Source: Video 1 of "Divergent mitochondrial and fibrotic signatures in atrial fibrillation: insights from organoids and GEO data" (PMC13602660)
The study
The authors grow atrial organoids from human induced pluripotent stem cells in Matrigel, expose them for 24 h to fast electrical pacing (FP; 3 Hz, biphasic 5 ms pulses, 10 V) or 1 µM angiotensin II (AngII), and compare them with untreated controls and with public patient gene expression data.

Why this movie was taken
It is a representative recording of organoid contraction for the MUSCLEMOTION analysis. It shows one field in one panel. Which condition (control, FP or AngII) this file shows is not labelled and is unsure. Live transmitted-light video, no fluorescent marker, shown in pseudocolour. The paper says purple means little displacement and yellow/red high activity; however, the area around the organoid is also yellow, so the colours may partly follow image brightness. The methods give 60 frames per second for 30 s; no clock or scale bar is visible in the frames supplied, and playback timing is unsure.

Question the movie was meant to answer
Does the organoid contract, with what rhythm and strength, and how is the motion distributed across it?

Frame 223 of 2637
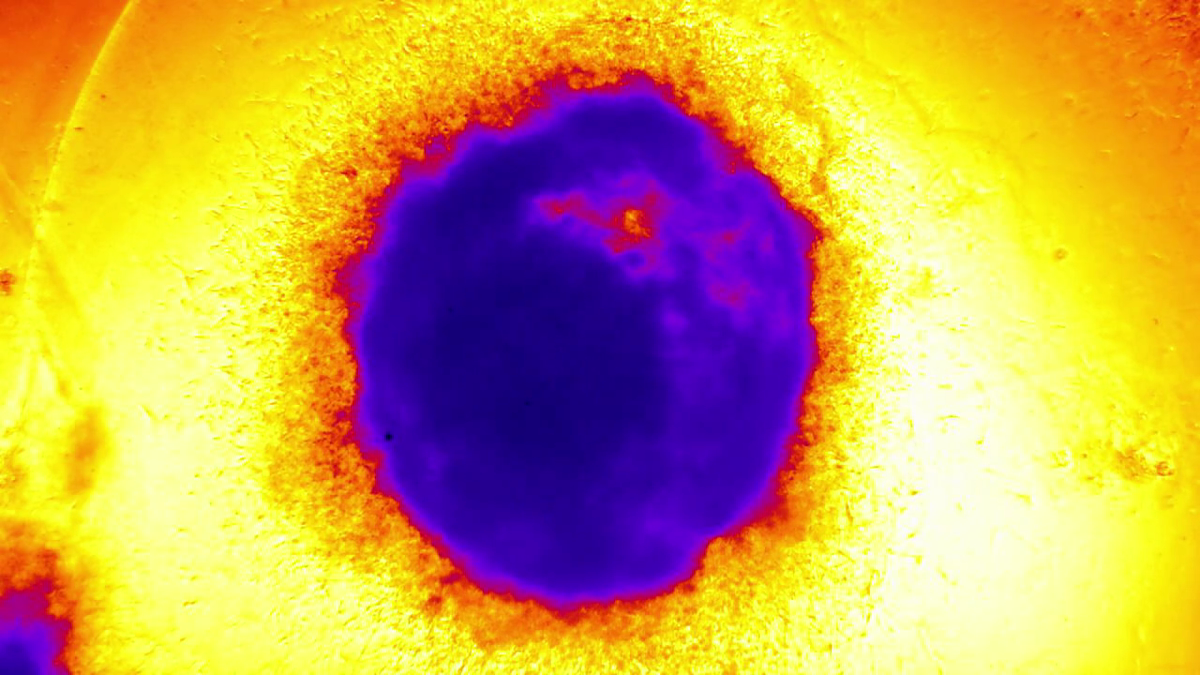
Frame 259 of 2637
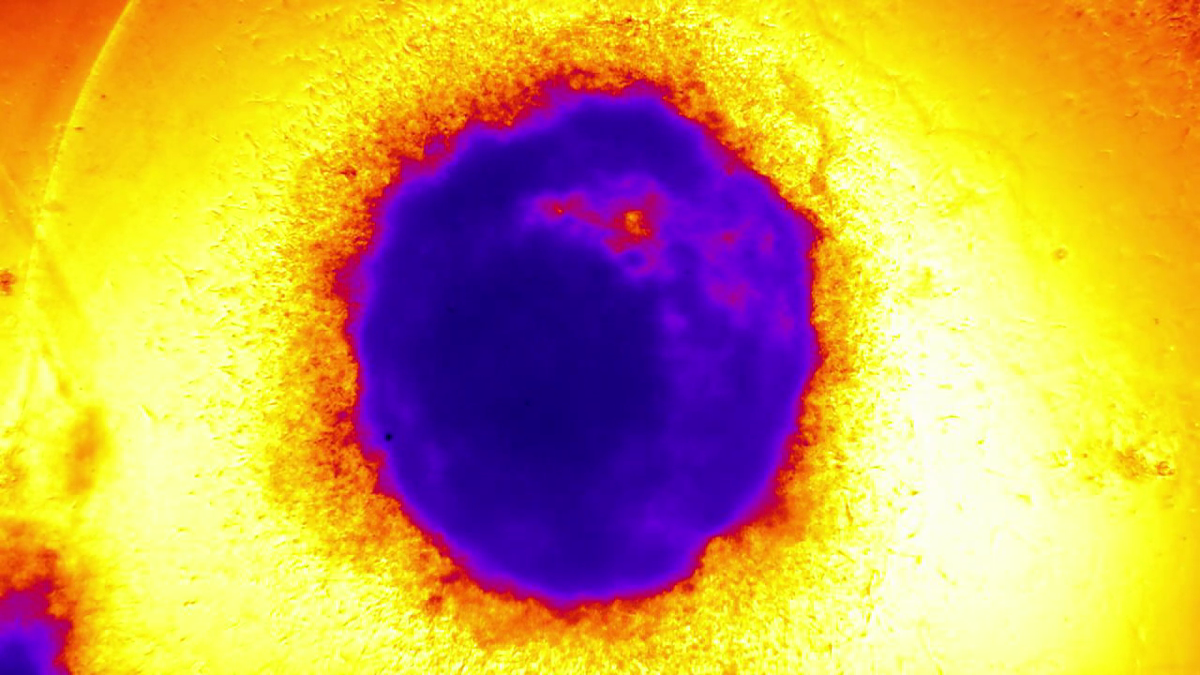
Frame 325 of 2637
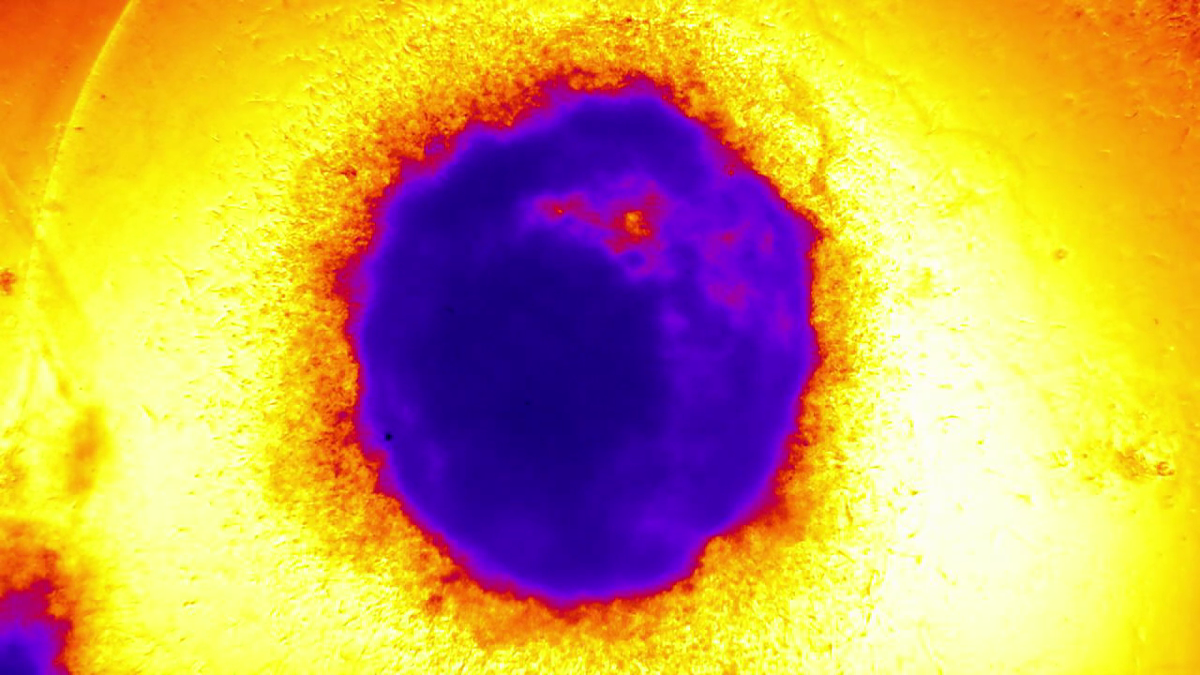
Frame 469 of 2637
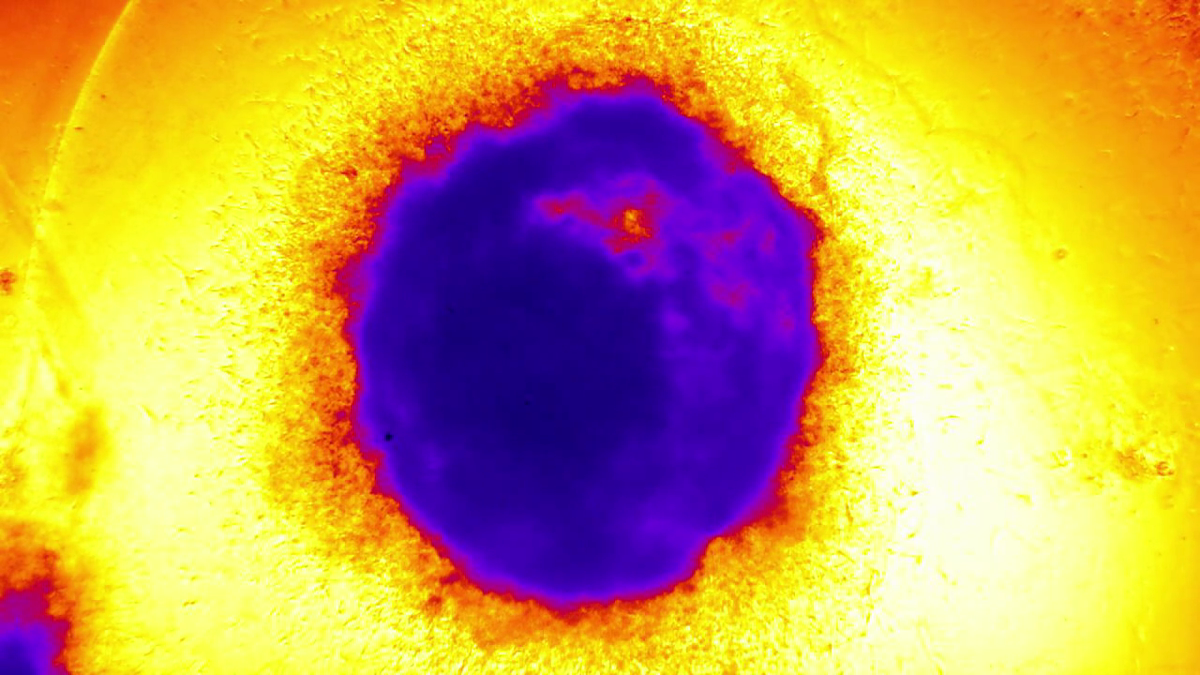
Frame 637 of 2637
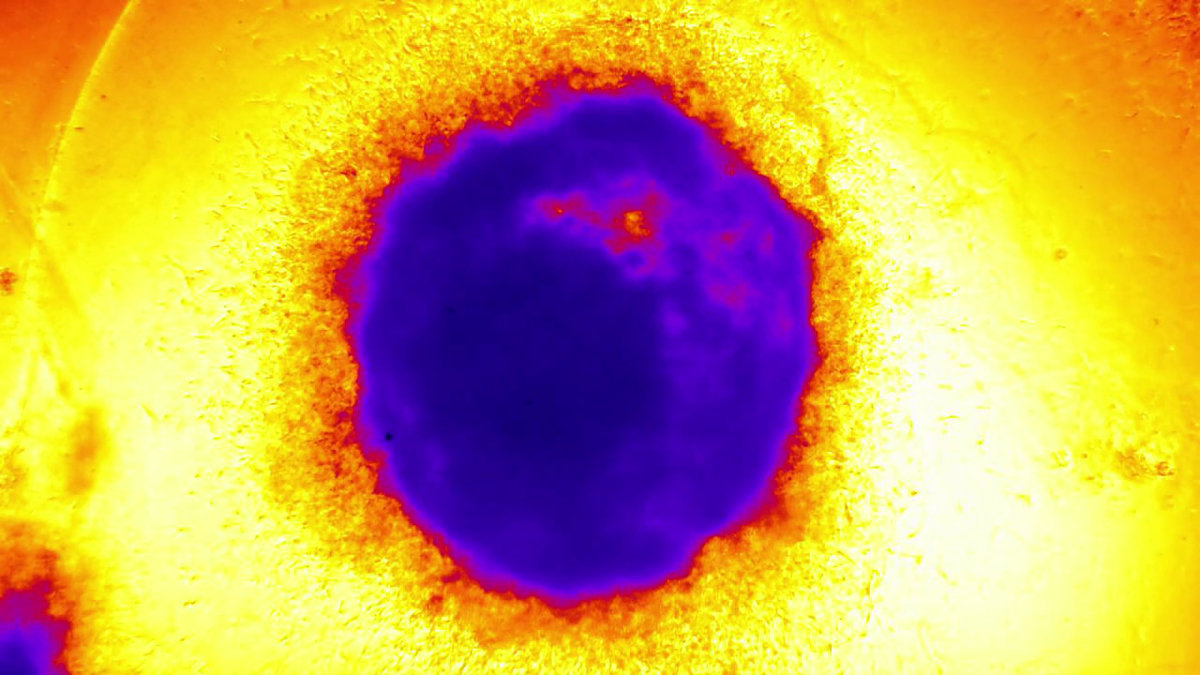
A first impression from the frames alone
Flank-to-near-shoulder beats show Wenckebach-like grouping and a recovery curve. Seen (beat times from the notes, read at about 5-frame steps; the contact sheets are too sparse to re-time them): the 15 flank beats are near 31, 206, 396, 566, 736, 861, 1036, 1231, 1391, 1571, 1741, 1941, 2126, 2301 and 2516. Near-shoulder beats are near 231, 446, 751, 1061, 1396, 1761, 1996, 2331 and 2571. Answered (Y) and unanswered (N) flank beats run N Y Y N Y N Y N Y N Y Y N Y Y, so two failures never occur in a row. When two answers occur in a row the lag grows: 25 then 50 then failure; 20 then 55 then failure; 30 then 55 as the movie ends. Lag also depends on rest since the last near-shoulder beat: 110-130 frames gives failure; 165-185 gives either failure or a late answer (50-55); 285 or more always gives an earlier answer (5-30). Established: lengthening delay followed by a dropped beat is type I (Wenckebach) block, and grouped ratios such as 3:2 and 2:1 also arise in weakly coupled oscillators. Inference: the link is a rate-dependent junction near its failure limit, not random dropout as my notes assumed. At 60 frames per second recovery would take nearly 3 s, far longer than an ordinary atrial refractory period, so post-repolarisation refractoriness or a phase-reset local pacemaker are candidates.

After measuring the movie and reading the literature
One organoid patch loosely times its neighbour's beats
In one film of one lab-grown human atrial organoid, a slow patch of wall made all nine of its beats shortly after a beat of a faster neighbour, which suggests, but does not prove, that the two are loosely linked; the cause of the link was not tested.

Two limits come first. The film shows motion only, so what links the patches cannot be tested. And the link rests on nine beats in one organoid; corrected over all 30 directed pairs of patches it is borderline (p = 0.054).

The organoid does not beat as one. Tracking the wall at 120 angles shows at least six patches contracting at their own times: the flank about every 178 frames, the near shoulder about every 293, and others at the bottom, top, upper left and 117 degrees. The upper-left patch moves the whole organoid, so I removed that motion before timing beats.

The first reader's list is nearly right: 15 flank and 9 shoulder beats, in the stated answered/unanswered order. Six of six unanswered flank beats have no shoulder motion, on a signal about twenty times its noise. One entry is wrong: the event at 1061 is mostly the top wall, and the shoulder peaks about 20 frames later. Its lag is then about 47 frames after 284 frames of rest, and one other long-rest lag is 1.2, so the long-rest rule fits only three of five. Rests before failures and answers overlap.

The Wenckebach argument is weak. When a slower rhythm is compared with a faster one, lag must grow between consecutive answers, and lag plus rest simply equals the slow interval. Uncoupled rhythms avoid double failures in 77% of runs, show growing lags in 83%, and give a mean lag-rest correlation of -0.65 against -0.81 observed.

What stands out is timing: 9 of 9 shoulder beats start within 60 frames of a flank beat, in both halves of the film. For this pair p is 0.0005 to 0.0125, and dropping any one beat leaves 0.002 to 0.007.

I favour weakly coupled pacemakers, at about even odds. One shoulder beat starts almost with the flank, and the top wall leads the shoulder in two of eight beats. Against this, my unfitted coupled model matched the lock in only 12% of runs, and back-action on the flank was not significant. Conduction failure, mechanical triggering and chance remain open.

Both other movies show patches at different rates, but neither gave a clean equivalent lock. The paper's text reports whole-organoid strength and speed; Fig. 3 could not be opened. The nearest known work, driven human stem-cell heart spheroids (PMC12900431), already shows late-phase triggering and N:M locking. Voltage mapping with stepped flank pacing would decide.

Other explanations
1. Rate-dependent conduction junction (true Wenckebach block). About 20%. For: the longest lags follow short rests and most failures follow the shortest. Against: uncoupled rhythms give most of this signature; 1.2-frame lag; 47-frame lag after 284 frames of rest; overlapping rests. Deciding test, not possible here: pace the flank at stepped rates under voltage mapping.

2. Chance among independent rhythms. About 18%. For: one film, nine beats, a pair picked by eye, family-wise p = 0.054, no equivalent lock in 0 of 2 other films. Against: p 0.0005-0.0125 for this pair, p 0.002-0.007 in 9 of 9 leave-one-out runs.

3. Mechanical link: flank contraction stretches or triggers the shoulder. About 10%; it could also carry the coupling in the best explanation. Against simple drag: shoulder beats are all-or-none and absent at 6 of 6 full-size flank beats. Deciding test: stop contraction while imaging voltage.

4. Artefact (whole-organoid shift, compression). About 2%. The upper-left patch moves the whole organoid and overlaps 2 of 9 shoulder beats (near 231 and 1083); both stay full size after regression. The 30-frame compression cycle does not match the beats.

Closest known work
PMC12900431 (opened, passages read), nearest: hiPSC-cardiomyocyte spheroids joined to a light-driven HEK spheroid. Same: a slow spontaneous oscillator under a faster rhythm, late-phase triggering (beyond about 0.7 of the cycle in its computational model), N:M locking. Differs: imposed pacing and voltage imaging. Left as new: a possible spontaneous version between patches of one atrial organoid, seen in one film and borderline after correction.

PMC6610482 (opened, passages): atrial-like hiPSC sheets with an isthmus show delay, intermittent block and 2:1 block at 6-7 Hz. Differs: paced, far faster.

PMC5929561 (opened, passages): cardiac microtissues linked through a fibroblast spheroid conduct with about 102 ms delay or fail in 9 of 35. Differs: paced; no rest-dependent grouping in passages read.

PMC517946 (opened, opening passages): independently beating rat myocytes synchronise after contact. Differs: single cells, full synchrony.

PMC8313529 (not opened, abstract opening only): mechanical communication between cardiac spheroids.

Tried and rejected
- Grouping and lag growth as proof of Wenckebach: rejected as diagnostic; uncoupled rhythms give them in 77% and 83% of runs.
- Hidden shoulder beats: 0 of 6.
- Whole-organoid shift as the cause: rejected by regression.
- Locks in the other 29 directed pairs: none passes correction; next best shoulder-top wall p = 0.013, family-wise 0.30. Bottom, upper-left and 117-degree patches show no significant relation to the flank.
- Two-way coupling: not shown. p = 0.06 and 0.07.
- Equivalent locks in the other movies: strong ones (R 0.89-0.98) are 1:1, probably one domain; other low p-values have R of only 0.23-0.25.
- Searches for Wenckebach in heart-cell aggregates or organoids: no direct match. The classic chick-aggregate papers were not reached.

